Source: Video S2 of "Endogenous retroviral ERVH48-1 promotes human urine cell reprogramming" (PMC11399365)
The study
The authors reprogram human urine cells into induced pluripotent stem cells (UiPSCs) with non-integrating plasmids, with or without overexpression of the endogenous retroviral gene ERVH48-1, and test the quality and differentiation potential of the resulting lines.

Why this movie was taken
It is part of the test of mesodermal differentiation. The line is UiPSC-L, from healthy donor L, a control line made with OCT4, SOX2, KLF4, SV40LT and miR-302-367 plus a GFP plasmid instead of ERVH48-1. The cells went through a cardiac differentiation protocol (CHIR99021, then IWP2 from day 5, then maintenance medium from day 7); the text cites the movies for about day 15. Companion movies show H1 embryonic stem cells and the other UiPSC lines. Single panel, apparently transmitted light with no fluorescent marker visible; the blue cross and circle appear to be a software overlay. Frame interval, playback speed and scale are not stated.

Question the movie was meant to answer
What do the cells in this culture look like and how do they behave during the recording, after the cardiac differentiation protocol?

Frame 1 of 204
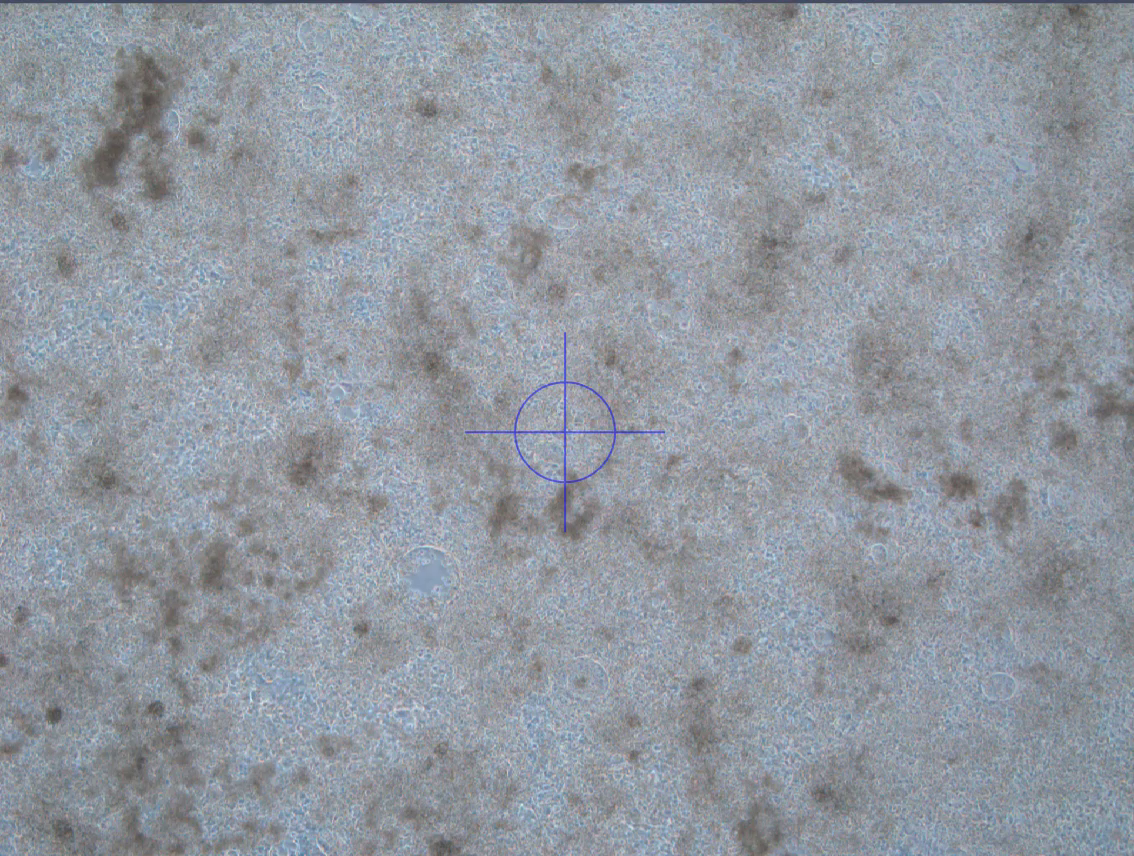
The UiPSC-L cells, which began as urine-derived epithelial cells from donor L, have been pushed through mesoderm toward heart muscle. CHIR99021 inhibits GSK3 and so mimics Wnt signalling, which drives pluripotent cells into mesoderm; IWP2 then blocks Wnt secretion, which favours cardiac fate. In other hPSC cultures, cardiomyocytes made this way beat spontaneously by about the second week: membrane depolarisation opens L-type calcium channels, the sarcoplasmic reticulum releases more calcium, and sarcomeres shorten. Gap junctions spread the impulse, so coupled cells contract as a sheet and drag their neighbours. The recording tests whether this control line, made without ERVH48-1, has produced such working tissue.

At this moment the cells form a nearly confluent, tightly packed layer, its fine granular texture coming from many small cell borders seen in transmitted light. Broad darker patches suggest places where cells have piled into thicker, multilayered tissue, while the compact dark clumps are probably dense aggregates or dead cells shed during differentiation. A few rounded clear spaces interrupt the layer and may be gaps or fluid-filled cavities. Nothing here identifies cardiomyocytes, since sarcomeres are not resolved and no marker is shown; only rhythmic, repeated displacement in later frames would show contraction.

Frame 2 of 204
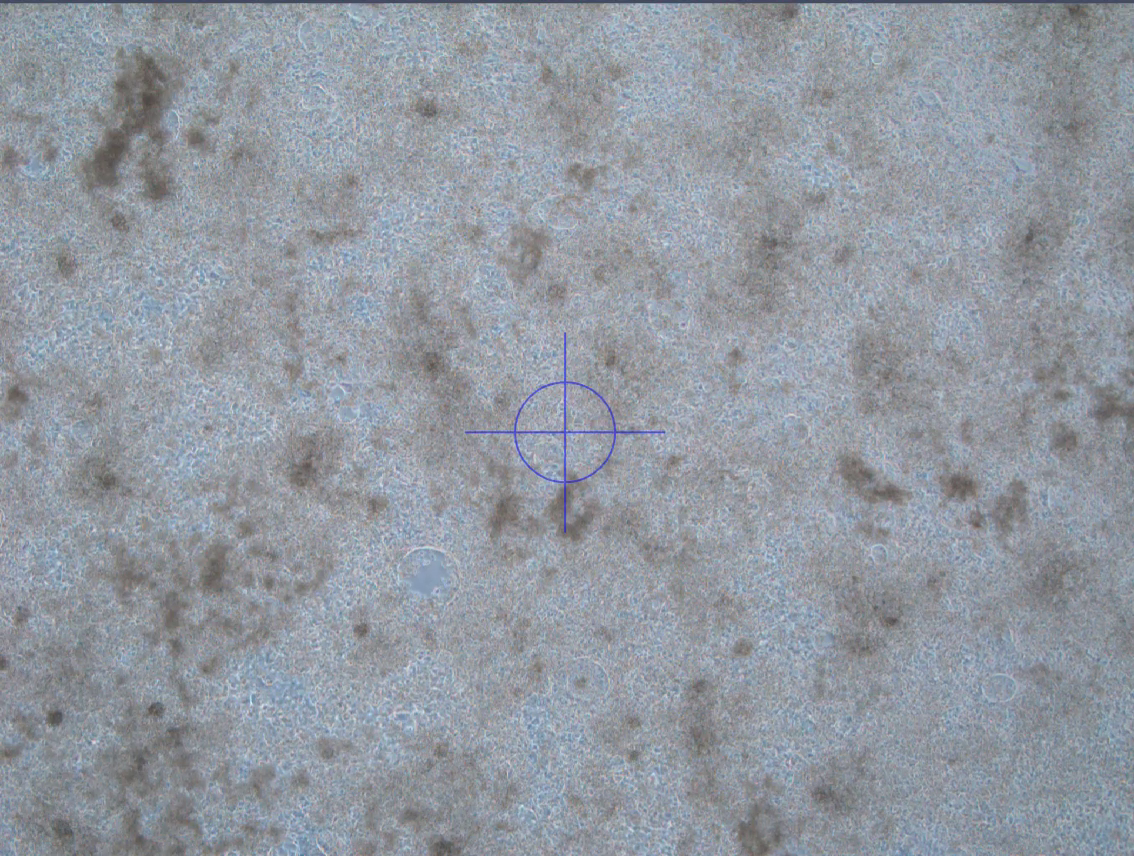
The tissue recoils across this single-frame step, so part of the layer was probably shortened in frame 1 and has now relaxed. The thick patches on the side of the field with the large clear space move away from the large elongated aggregate on the opposite side, by roughly 0.2 to 0.3% of the field's width, and the gap's rim moves back about half as far. The aggregate itself hardly shifts.

The unequal movement matters. A knock to the stage would carry every structure equally, whereas a layer deforming from within moves most near the cells that pull and least where it is held. Relaxation in cardiomyocytes would fit: SERCA pumps calcium back into the sarcoplasmic reticulum, NCX exports the rest, crossbridges detach, and stretched junctions and matrix spring the tissue back. One step could still be an isolated disturbance. If it is a heartbeat, the same patches should be pulled the same way again and return to this position.

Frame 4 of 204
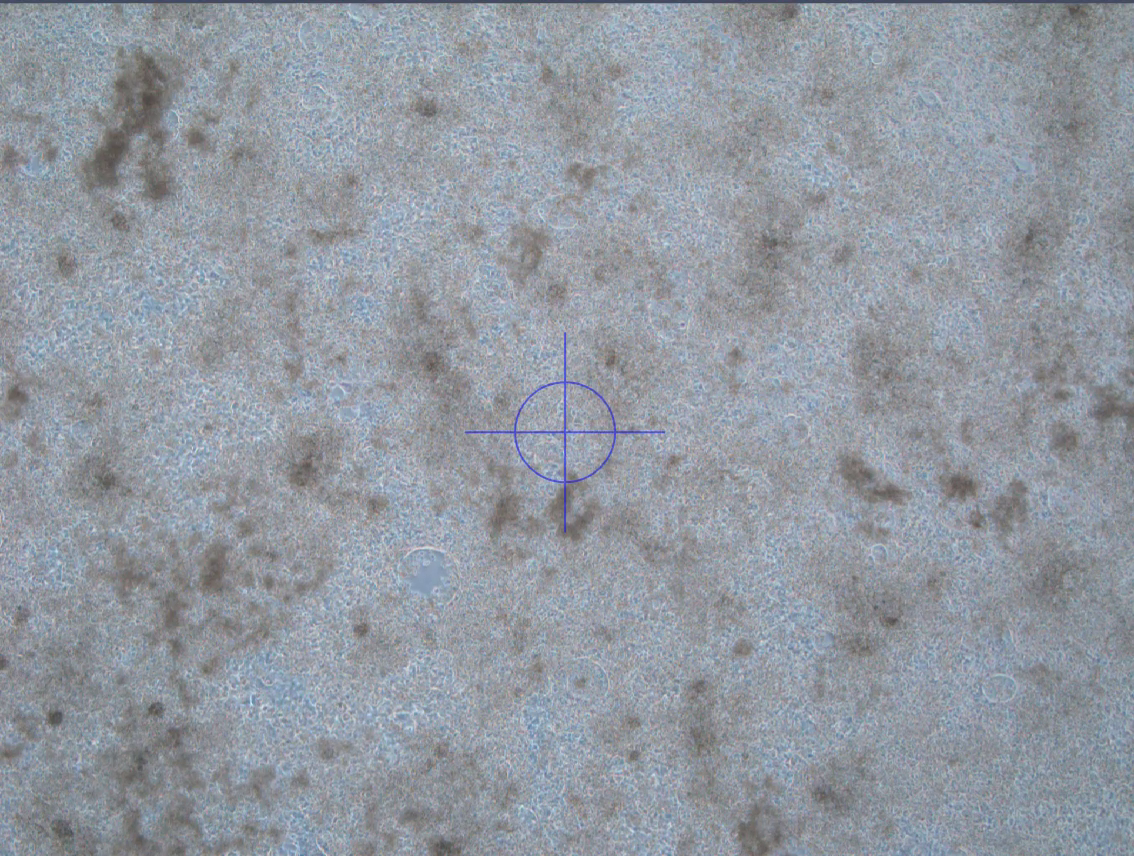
Most of the layer is now relaxed. The thick patches, the gap's rim and the dense clumps hold the positions they recoiled to, and only the far corner, diagonally opposite the elongated aggregate, still moves: the cells there slide outward by about 0.3% of the field's width. That corner is probably recoiling later than the rest, as expected if excitation or passive pull reached it last.

Between beats, cardiomyocytes sit with low cytosolic calcium while the membrane drifts slowly toward the next threshold. Junctions and attachment to the dish then set the resting shape, so the unchanged gap shows that steady tension in the layer is balanced. That balance is not specific to heart cells, since fibroblast-like or epithelial cells would hold the layer in the same way. The delayed corner is more informative, because it separates movement within the tissue from a uniform shift of the field.

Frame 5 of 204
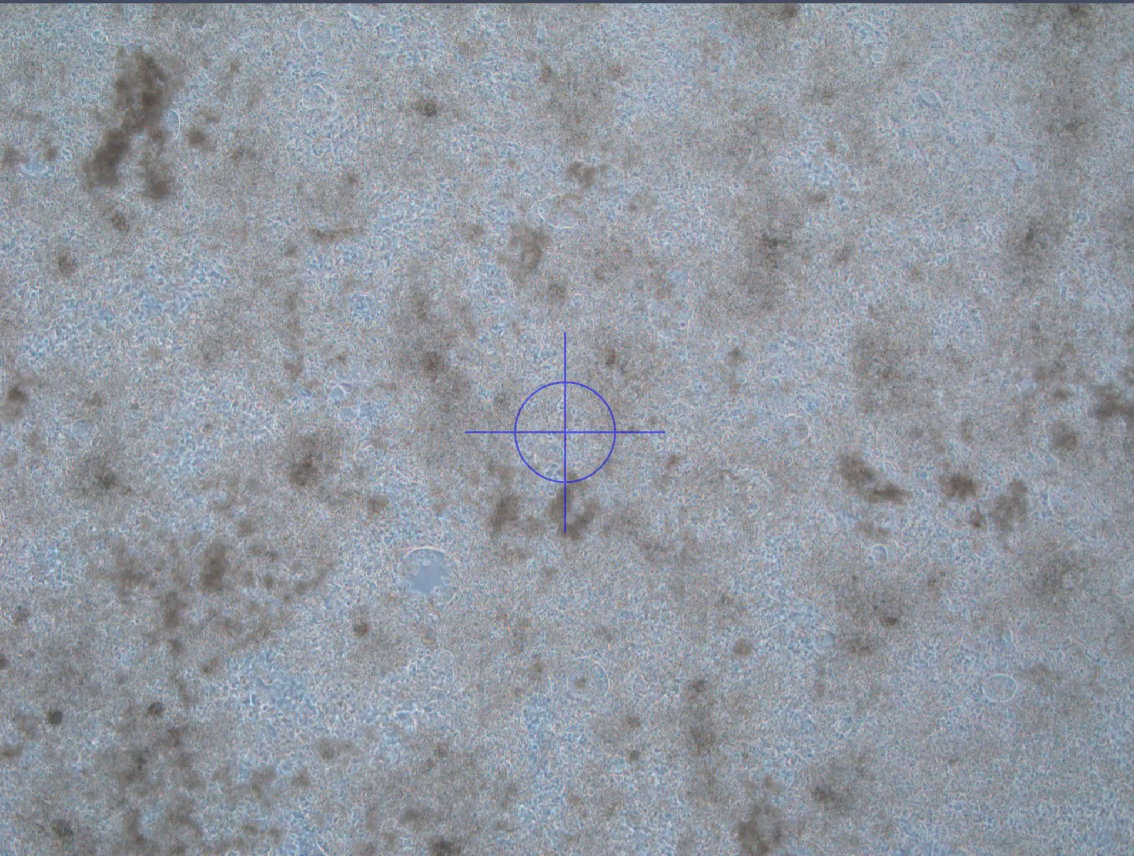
The layer is pulled again, this time starting on the side of the large elongated aggregate. Cells between that aggregate and the field centre move toward the aggregate's side, away from the centre, by up to about 0.2% of the field's width. The tissue around the large clear space has barely moved, and the far corner remains at rest. The paired small clear spaces stay separate because their whole neighbourhood moves together.

This is what an early phase of contraction would look like: calcium binds troponin, myosin begins to pull, and attached neighbours are dragged along. It would be local at first because excitation takes time to cross gap junctions. In other iPSC-derived cardiomyocyte sheets, excitation spreads in one direction, although shortening can begin at several sites [PMC7511828]. I cannot tell which cells generate the force here and which are passively towed.

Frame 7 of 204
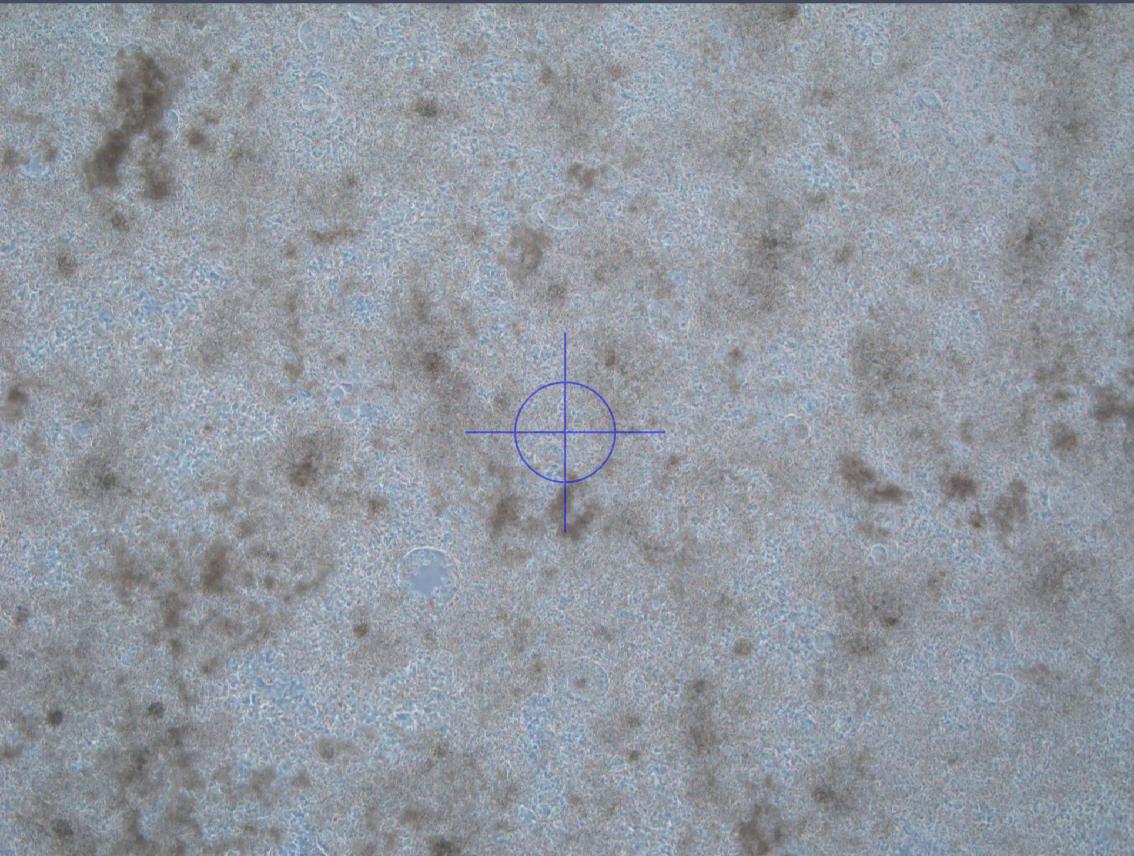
The pull has crossed the field and most of the tissue has recoiled. In the intervening frame, the aggregate side was already back at rest while the thick, mottled tissue around the large clear space was drawn toward it by about 0.2 to 0.3% of the field's width. Now those patches are back where they were, and only the far corner is displaced, as the last part to respond. The offset I noted before was therefore the leading part of a brief movement that travels through the layer and reverses.

This is the shape of a beat in a coupled sheet: sequential shortening, then elastic recoil. Two thick patches move most, while the cells between them move only about a third as far, so contractile cells, looser attachment or both are probably concentrated in the patches. Density alone does not identify muscle, since multilayered areas can also hold stromal cells and debris.

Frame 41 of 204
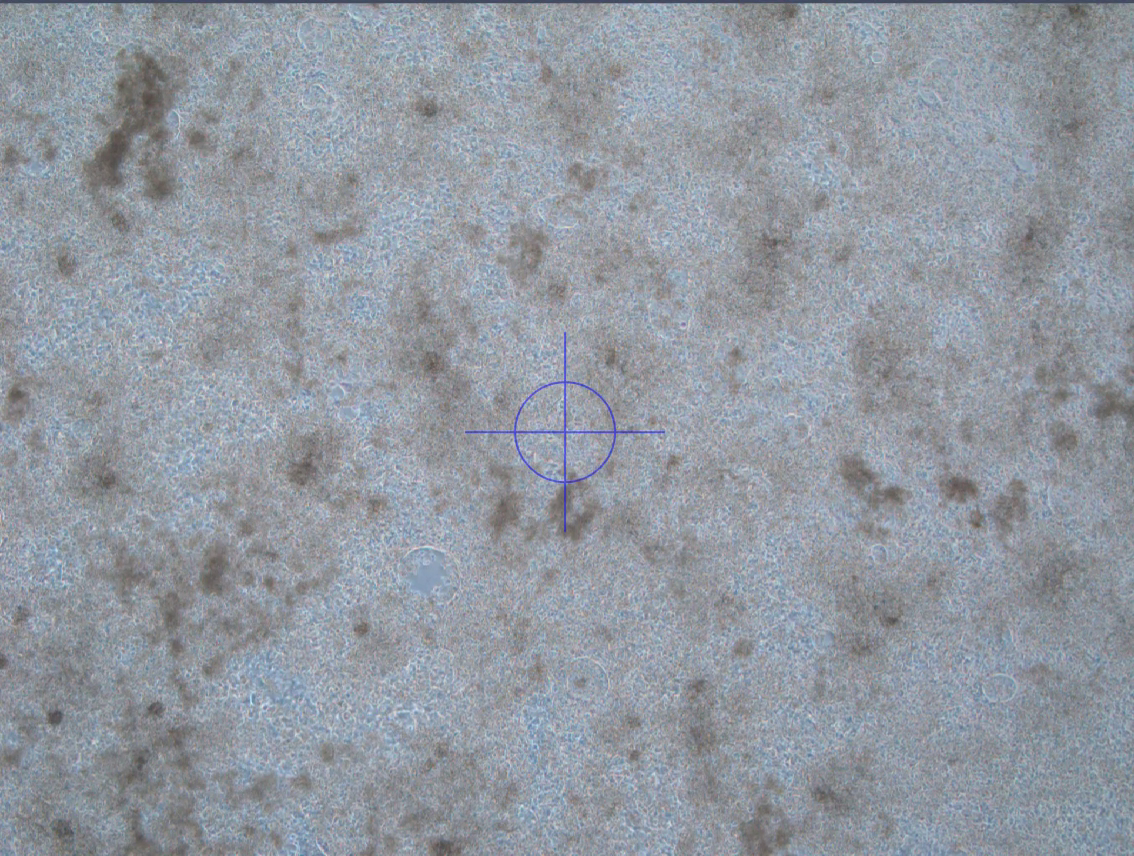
The sheet is contracting in this frame, with the pull spread over the aggregate side and the middle of the field and the tissue beyond the clear space only beginning to follow. Six such movements have come since the last note, one about every six frames. Each lasts one or two frames, draws the same patches toward the aggregate's side, and ends in recoil to the same resting layout. Regular repetition with a longer rest than pull fits pacemaker-driven beating: the membrane drifts to threshold, calcium is released, and the cells shorten and relax.

The return to one resting shape shows that junctions and adhesion store the strain elastically, without detachment or compaction. Something slower also happens on top of the layer. A faint, curved piece of dark material between the aggregate and the field centre has straightened into a compact rod, while the cells under it keep their places; it is probably loosely held debris or a small cell cluster.

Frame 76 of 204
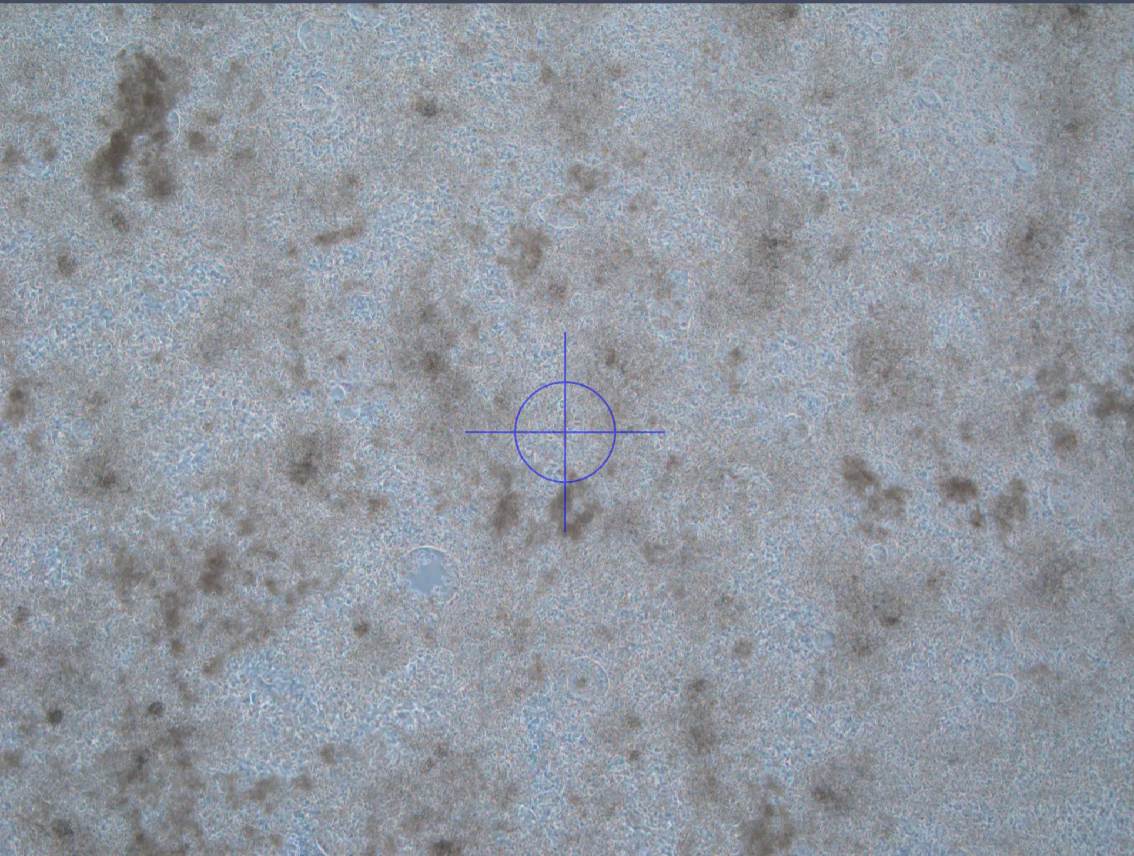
The tissue is caught near the height of another beat. The middle of the field moves most, by up to about 0.3% of its width, and the thick patch near the large clear space is being drawn toward the aggregate's side. Six beats have passed since the last note, at the same spacing of about six frames, so the rhythm is steady. The same patches again move far more than the cells between them.

That repeatable pattern argues for fixed mechanical properties in the tissue: places where contractile cells pull, and places where stiff or firmly attached neighbours resist. Steady timing suggests one dominant pacemaker region, with the rest of the field following through gap junctions, although its source may lie outside the view. The gap keeps its outline from beat to beat because its rim is carried as a unit rather than torn or squeezed shut.

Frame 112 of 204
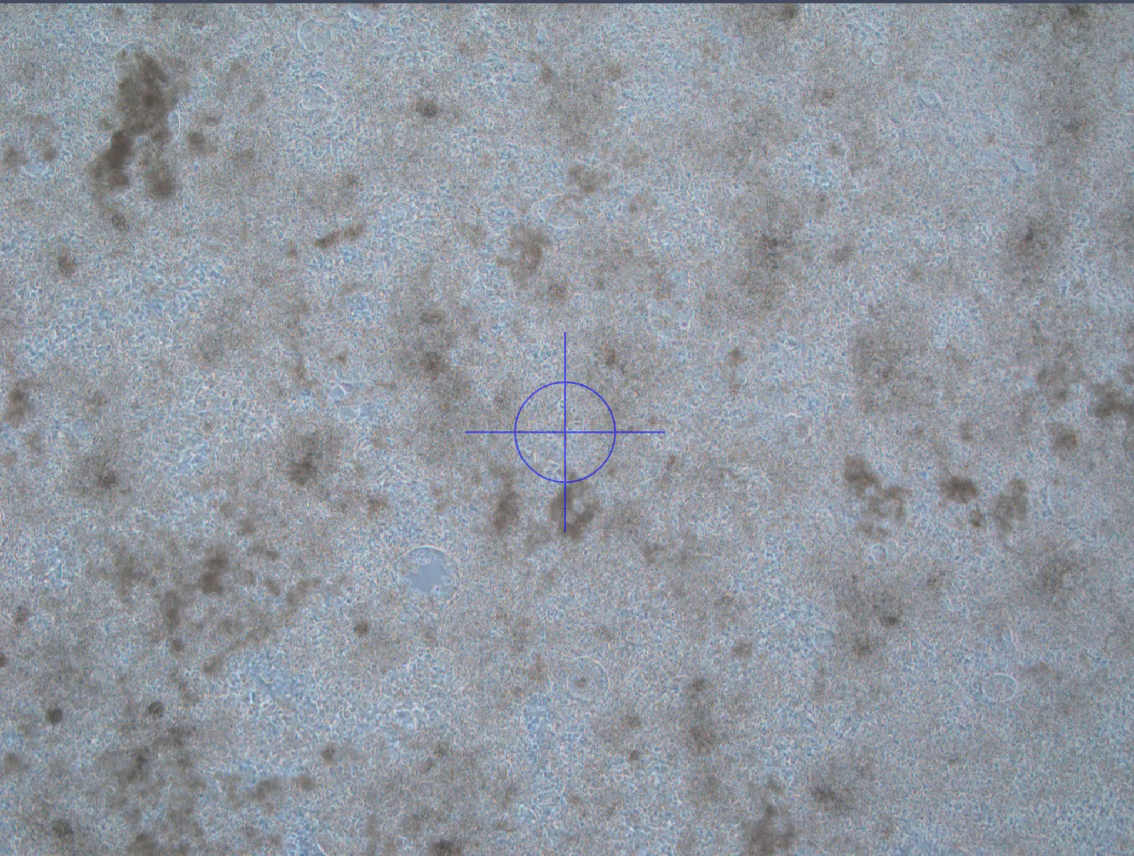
This frame shows a later phase of a beat. The aggregate side is already relaxing, while the thick mottled patch beside the large clear space and a second patch across the field are displaced by about 0.2 to 0.3% of the field's width, and the gap's rim is carried with them by somewhat less. Six more beats have followed the last one without a missed cycle that I can detect. The order is the same each time, from the aggregate's side toward the far corner, as a coupled sheet would show if excitation came from one direction.

The resting layout survives all of this, so adhesion and junctions tolerate repeated strain. The dark material above the layer is less stable. One aggregate on the opposite side of the field has opened from a bent bar into a ring, and strands of the large elongated aggregate have shifted slightly, which suggests loose attachment or slow remodelling.

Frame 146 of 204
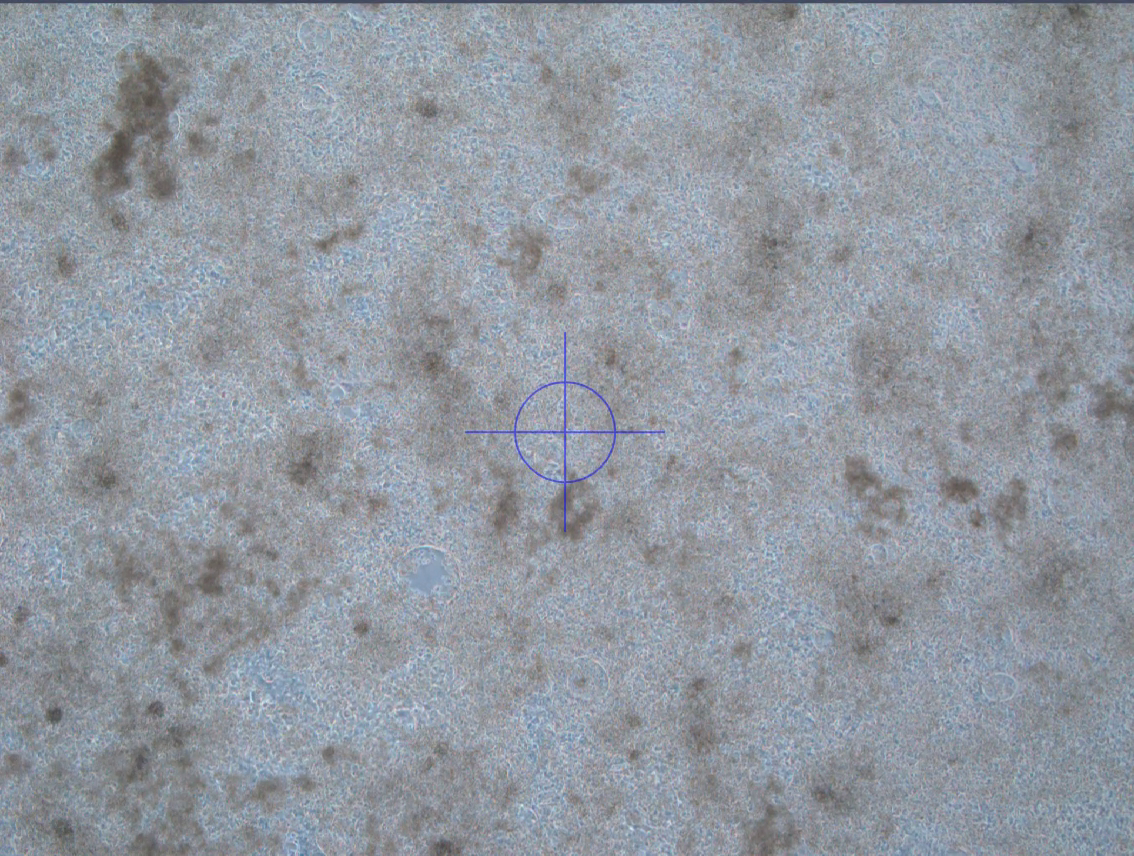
The layer is again in the late part of a beat. The pull has largely left the aggregate's side and is strongest in the patches around and beyond the large clear space, where displacement reaches roughly 0.3% of the field's width. Six beats separate this frame from the last note, with no change in spacing that I can detect. A stable rhythm means that, over this stretch, pacemaking, calcium handling and cell coupling show no sign of failing, if these are cardiomyocyte beats.

The cells' small displacement does not by itself mean weak muscle. An attached, nearly isometric sheet can develop force while moving little, and stiff non-muscle neighbours would reduce motion further. Calcium imaging would report excitation directly, and blocking myosin with blebbistatin would show whether the movement needs actomyosin. Cardiac troponin T staining could identify which patches contain heart muscle.

